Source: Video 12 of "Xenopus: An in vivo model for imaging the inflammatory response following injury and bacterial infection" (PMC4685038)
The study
The authors wound the fins or tails of living, anaesthetised Xenopus laevis larvae, with or without bacteria, and film and track fluorescent myeloid cells (granulocytes and macrophages).

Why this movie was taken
It looks at labelled cells around capillaries close to a wound (within 0.5 mm); a companion movie covers a capillary farther away. The larva is lurp1:GFP (about stage 50), with a biopsy punch wound (0.3 mm punch) in the ventral fin, at the right of the movie. Green is GFP, present in most myeloid cells; it does not separate granulocytes from macrophages. Grey is transmitted light. Red masks, drawn on the first frame only, mark blood vessels. Multicoloured lines are the authors' computed tracks of GFP+ cells. The paper does not say what the black patch at upper right is. The caption says "130 min after" wounding; whether this is the start or the period covered is unclear. The general methods give one confocal stack every 2 min, flattened; no clock is printed. Scale bar 100 µm.

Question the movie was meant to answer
Where are the labelled myeloid cells relative to nearby capillaries after wounding, and do their positions, paths or directions change over time?

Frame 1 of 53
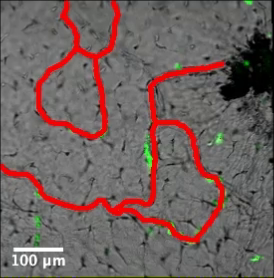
The ventral fin of a tadpole is two thin epidermal sheets around a loose, collagen-rich matrix, crossed by capillary loops and scattered with stellate cells, probably mesenchymal, visible here as dark branched bodies. Blood normally carries myeloid cells through these loops, while others reside in or patrol the matrix. In other vertebrates, injury signals make vessel walls adhesive, so leukocytes slow, crawl along the endothelium, cross it and migrate through tissue toward damage. The experiment asks whether lurp1:GFP myeloid cells near a punch wound follow such a path from nearby capillaries.

At this moment GFP+ cells are sparse and unevenly distributed. Several lie against the loop nearest the wound, while the more distant loop shows only faint signal at its edge. The brightest signal stretches about 65 µm along one capillary limb, so it is either a very elongated cell or, more likely, several cells in a row. Other cells already sit in the matrix away from the marked vessels, including one between the near loop and the wound side. This arrangement fits recruitment through local vessels, but resident cells could look the same. The mask covers the lumens and the stack is flattened, so cells inside and beside a vessel cannot be separated, and one frame gives no direction.

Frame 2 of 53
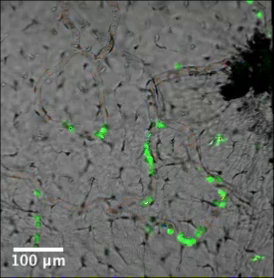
Myeloid cells turn out to be concentrated along the capillaries, in the lumen or pressed against the wall. With the mask gone, GFP+ cells line much of the near loop, including a curved group that follows its lower bend, and two groups sit at the bottom of the farther loop. These cells were almost certainly hidden before, so their appearance is not a wave of arrivals.

Cells that were already visible, such as the row on the near limb and the matrix cell toward the wound, have barely moved. The paper's companion movie prints a clock that starts at 130 min after wounding and advances about 40 s per frame; this movie probably shares that pace, rather than the general 2 min per stack. Either interval is too slow for free flow and suits adhesion, crawling or perivascular residence. In other vertebrates, inflamed endothelium holds leukocytes through selectins and integrins, and that is probable here but not shown. One exception is a GFP+ cell newly visible above the black patch, which may have moved in quickly. No cell has yet been seen crossing a vessel wall.

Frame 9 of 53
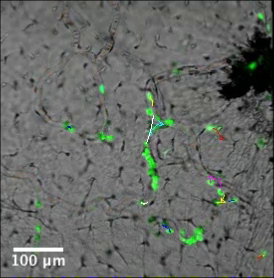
The capillaries now appear to hold both newly delivered and crawling myeloid cells. One GFP+ cell appears abruptly midway along a limb of the farther loop and then stays put for the rest of the interval, as expected of a cell carried in by blood and then arrested, by adhesion or by lodging in a narrow lumen. On the near limb, another joins the lower end of the row, extending it to about 90 µm, and two appear just above the branch point within two frames, then begin to creep up the limb. A further cell is seen in the outer arm for a single frame, probably carried past. Tracks here are less secure, because crowded cells can be swapped.

Matrix cells move independently, which points to active migration. The one between the near loop and the wound side travels about 25 µm (3-4 µm per frame, or roughly 5 µm/min at 40 s per frame), but back toward the capillaries; another farther down shifts about 15 µm toward the wound. Beside the outer limb, a small GFP+ body now extends wound-ward from the group, a candidate for exit, though the flattened stack cannot show it crossing the wall.

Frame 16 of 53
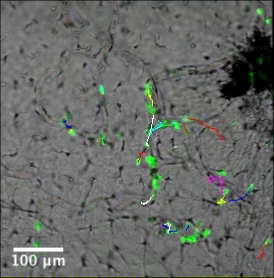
Myeloid traffic here runs both to and from the capillaries, with no common wound-ward heading. The matrix cell that had turned back keeps going, covering about 50 µm (7 µm per frame, or roughly 10 µm/min at 40 s per frame) until it reaches the top of the near loop's outer arm. Another climbs the near limb to the bottom of the row. Such steady travel implies active crawling, perhaps along the vessel or under mixed cues; retreat of wound-experienced leukocytes is known in zebrafish (PMC7604347), but this cell's history is unknown.

Meanwhile, a GFP+ cell bulges from the near limb, separates and moves about 20-25 µm away on the side facing away from the wound. At the bottom of the farther loop, a rounded cell also separates, moves about 25 µm toward the wound and dims, probably by leaving the focal depth. Both are good exit candidates, though either could have been perivascular already. The row opens into separate bodies, confirming several cells. Beside the outer limb, the earlier candidate advances another 40 µm wound-ward as a distinct, motile cell. The arrested cell in the farther loop stays put, suggesting firm adhesion or lodging.

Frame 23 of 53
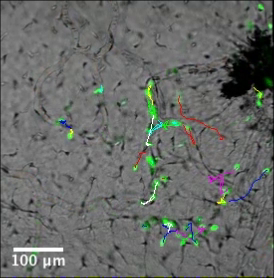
Myeloid cells now detach from and patrol around the capillaries more openly, and again no single heading dominates. Beside the outer limb, two GFP+ cells continue wound-ward, one by about 40 µm and another by about 30 µm (4-6 µm per frame, or roughly 6-9 µm/min at 40 s per frame). The matrix cell I had followed back to the near loop does not stop there. It turns sharply and travels another 45 µm or so away from the arm, which argues against re-entry and suggests changing or competing guidance cues. Within or on the vessels, one cell leaves the near limb, rounds the bend and crawls about 50 µm toward the black patch before it is lost, and a faint one moves down the outer arm. Zebrafish leukocytes often crawl on the outer face of vessels (PMC7604347), so even this need not be luminal. The sudden jump of the arm's track back to its top is probably a swap onto a brighter neighbour.

A GFP+ body separates from the wound-facing side of the near limb, a new exit candidate. In the farther loop, the arrested cell pushes a process sideways, so it is motile rather than passively lodged. The curved group on the near loop's lower bend loosens into individuals; two have moved about 15-20 µm, one of them off the bend, so this group now offers exit candidates too.

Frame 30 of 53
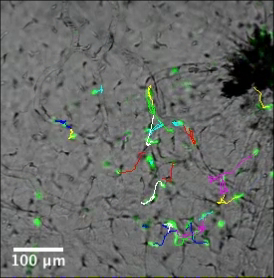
Myeloid cells in the matrix on the wound side now share a clearer wound-ward heading, whereas cells nearer the capillaries still scatter. One beyond the outer limb crawls steadily for about 45-50 µm (6-7 µm per frame, or roughly 10 µm/min at 40 s per frame). A neighbour that had lingered sets off midway and covers about 35 µm the same way, and a third passes out of the field. The matrix cell that had turned away from the outer arm, now blurred by depth, curves again and heads toward the black patch, so its retreat was a loop rather than a lasting reversal. The near-limb exit candidate instead moves about 30 µm farther from the wound. Any wound gradient is thus probably weak or contested, or cells differ in their response.

The capillaries remain active. A GFP+ cell pauses for several frames in the vessel leading to the black patch, then disappears, probably released into flow. Beside the vessel farthest from the wound, two rounded cells appear abruptly at the wall line and then move in file along a straight path below it, as if blood had delivered them into an unmarked branch. On the near loop's lower bend, the group keeps dispersing: one cell moves off away from the wound and another toward it.

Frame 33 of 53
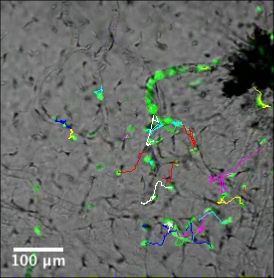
Blood has just delivered a batch of myeloid cells into the near capillary, where they have stopped in single file. Between two consecutive frames, the stretch between the black patch and the bend, previously almost empty, gains about 100 µm of GFP+ cells. The near limb below the bend, which already held crawling cells, becomes wider and fully packed, and another body sits at the head of the outer arm. They then stay almost in place for the next two frames, resolving into rounded bodies. That is far too fast for crawling and supports vascular delivery followed by arrest. An additional GFP+ body appears in a distant vessel in the same frame, possibly carried by the same surge.

Because the whole file stalls together, local flow has probably slowed or the lumen has jammed; adhesion to activated endothelium could contribute. None of these arrivals has visibly exited. The earlier row below the branch point is not part of the file; it remains visible and had already dwindled to a few bodies.

In the matrix, the leading cell crawls another 20-25 µm or so wound-ward, while a neighbour curves aside and the blurred cell beneath the filled vessel keeps edging toward the black patch. The sudden jump of one lower track onto an already visible cell is probably a tracking swap.

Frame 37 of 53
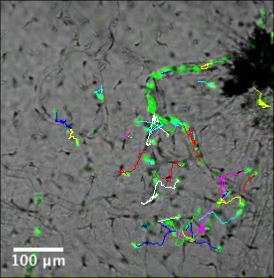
The near capillary has not cleared: myeloid cells remain stalled in it for all four frames, and the file still extends past the branch point. The leading cell creeps toward the black patch at a few µm per frame, while the cells behind it settle with small shifts and a small gap opens below the bend. In the last step, GFP+ signal bridges the near limb and the outer arm. Packed cells have probably squeezed or crawled forward under weak flow, so the jam yields slowly, with adhesion still possible. No newcomer visibly leaves the column. Lower on the arm, another cell creeps about 20-25 µm along the vessel.

Wound-side matrix cells strengthen their shared heading: two advance about 30 µm wound-ward (7-8 µm per frame, or roughly 11 µm/min at 40 s per frame), while the leader passes out of the field. Beneath the filled vessel, the cell that had earlier skirted the outer arm and looped back also covers about 30 µm toward the black patch, completing its turn. Elsewhere headings stay mixed: a cell on the far side of the near limb approaches it, and the cells from the lower bend spread both ways. The long track segments linking this region to that cell are probably identity swaps.

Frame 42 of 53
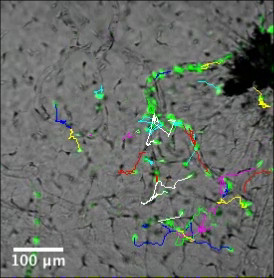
The jam in the near capillary is loosening, though most of its myeloid cells have not left. The leading cell creeps on to the edge of the black patch, and gaps widen behind it and along the near limb. The GFP+ bridge into the outer arm lasts one more frame, then breaks, leaving a rounded cell at the head of the arm, as if packed cells had slipped through the branch point. This piecemeal loosening suggests crawling or weak flow rather than a flush. Lower down, one cell continues about 25 µm along the arm.

From midway, a thin GFP+ process projects from the arm's wound-facing side and persists, a possible early exit, but the flattened stack cannot show it crossing the wall. The straight track leaving the arm nearby is a swap onto an existing matrix cell.

Wound-side matrix cells keep their heading, two covering about 25-30 µm (5-6 µm per frame, or roughly 8 µm/min at 40 s per frame), one reaching the field's edge, while a neighbouring pair lingers. The matrix cell that had looped back reaches the edge of the black patch. Several lower cells now also move wound-ward, but others diverge, so guidance is still uneven.

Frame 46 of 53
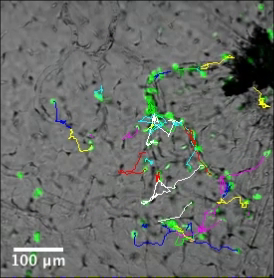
The near capillary is emptying mainly at its end by the black patch. One frame later, the column's leading GFP+ cell has reached the patch edge and the stretch behind it is sparse, so these cells probably slipped on under brief flow or crawled out of view. The bend and near limb stay occupied, consistent with adhesion or tight packing.

The outer arm now gives one of the clearest exit candidates. The thin process on its wound-facing side comes away as a small, faint rounded body about 25 µm farther into the matrix, although passage through the wall still cannot be resolved and a perivascular origin is possible. Lower on the same side, another body begins to protrude from the arm.

More matrix cells crawl wound-ward, several covering 20-25 µm (5-6 µm per frame, or roughly 8-9 µm/min at 40 s per frame), including cells from inside and below the near loop, one of which reaches the outer arm, and one that skirts the outside of the farther loop. A lingering wound-side cell also sets off, leaving its track behind. Others barely move, so alignment is broader but incomplete. The abrupt reversal of a track below the loop is probably an identity swap.

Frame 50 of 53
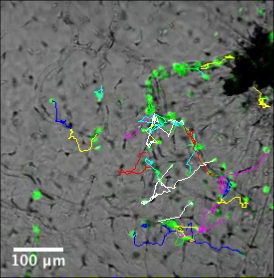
The near capillary is being restocked or repacked rather than draining. After two quiet frames, GFP+ cells abruptly fill the sparse stretch between the bend and the black patch, while the column in the near limb thins to more separate bodies. In that same step, a GFP+ body appears beside the farther loop's lower cells, then settles about 10 µm closer to them. A brief pulse of flow, shifting stalled cells and delivering others before stopping, explains this better than crawling, although a small depth change could reveal some bodies. The emptying beside the patch was therefore only a temporary gap.

The outer-arm exit candidate keeps going: the small, faint body moves another 15 µm or so, to about 50 µm from the arm, so it is a free matrix cell, even though its passage through the wall was never resolved. A brighter body lower on the arm elongates toward the wound but stays attached. Wound-side matrix cells keep crawling: one covers about 20 µm wound-ward, and the cell that had reached the outer arm passes about 30 µm beyond, apparently crossing above or below the vessel (5-8 µm per frame, or roughly 8-11 µm/min at 40 s per frame). Lower cells advance more slowly or linger, so guidance remains uneven. The new straight track inside the loop is probably an identity swap.

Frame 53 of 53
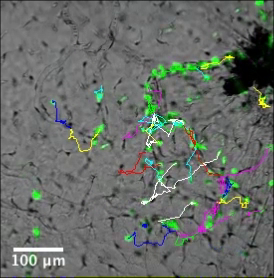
The near capillary ends the movie still packed with stalled myeloid cells. Its GFP+ bodies spread a little more evenly between the bend and the black patch, but no flow pulse flushes them out, so weak flow, adhesion or both probably still hold them. Beside the near loop's lower bend, one GFP+ body appears between two frames, perhaps another delivery or a cell changing depth. The elongated body on the outer arm's wound-facing side stretches farther but stays attached, leaving its exit unresolved. GFP+ signals flare over the patch and soon dim, perhaps cells passing in a vessel or changing depth.

Matrix cells keep crawling wound-ward: the one that crossed the outer arm covers another 20 µm, and a bright one near the field's edge about 15 µm (5-7 µm per frame, or roughly 7-10 µm/min at 40 s per frame). Others still diverge, including one inside the loop heading downward and a lower cell edging away from the wound. The sideways track jump onto the near limb is probably a swap.

Overall, myeloid cells accumulated in nearby vessels while more matrix cells became mobile and tended, never uniformly, toward the wound; recruitment through the vessel wall is plausible but not demonstrated.

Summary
The companion movie's clock starts at 130 min after wounding and advances about 40 s per frame. If this movie shares it, as similar cell speeds per frame suggest, it spans about 35 min; at 2 min per frame it would span 104 min and all speeds would be three times lower. Blood vessels carry myeloid cells into the fin, and matrix cells crawl independently at roughly 3-8 µm per frame (about 5-12 µm/min at 40 s). From the start, GFP+ cells line the near loop and sit at the bottom of the farther one. By frame 16 (about 10 min), cells patrol around the capillaries, with headings both toward and away from the wound, and cells separate from the near limb and the farther loop. At frame 31 (about 20 min), about 100 µm of GFP+ cells enter a nearly empty stretch of the near capillary within one frame, then stall in single file. This is too fast for crawling, so blood flow probably delivered them. The column loosens by frame 42 and its patch end thins by frame 46, but it is repacked at frames 49-50 and persists at frame 53. Meanwhile, more matrix cells become mobile, many crawling wound-ward while others reverse, linger or diverge.

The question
The movie answers it partly. Myeloid cells lie along or within nearby capillaries and in the surrounding matrix throughout (frames 2, 16, 53). Their positions clearly change: the near capillary fills abruptly (frame 31) and is still occupied at the end. Directions change only modestly: roughly half to three-fifths of the isolated moving cells off the vessels head wound-ward up to frame 30, about three quarters in frames 30-45, and somewhat fewer afterwards, with small numbers throughout. Several cells separate from vessels (near limb and farther loop by frame 16, lower bend of the near loop in frames 17-30, outer arm in frames 40-50), but flattened stacks and unlabelled endothelium cannot distinguish exit from perivascular cells moving away; in zebrafish larvae many leukocytes crawl on the outer face of vessels (PMC7604347). Track swaps weaken the path evidence, and without an unwounded control the movie cannot show that wounding caused these changes.

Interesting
1. The near capillary fills in one frame and stays packed, while the farther loop gains only a few cells, late (frame 49). This could mean local stasis or adhesive trapping. Rapid filling is very likely; its cause is uncertain. Fast imaging of red cells and plasma dextran, with and without integrin or selectin blockade, would separate flow from adhesion.

2. Some matrix cells reverse while neighbours advance. One approaches the outer arm (frames 2-16), turns away, then loops back toward the black patch (frames 24-41), so a reversal need not be a retreat. Competing cues, or different responses of granulocytes and macrophages, could explain this. I am fairly sure of the path, not of the cause. Subtype-specific reporters and unwounded controls, with manually checked tracks, would test it.

3. Rounded GFP+ cells far from the wound move in file along a straight line that starts at the marked vessel and runs away below it (frames 2-20, 24-37). They probably occupy an unmarked capillary branch, although a lymphatic or perivascular path is possible. The shared line is clear; the structure is a guess. Endothelial and lymphatic reporters, plus injected dextran and unflattened stacks, would identify it.

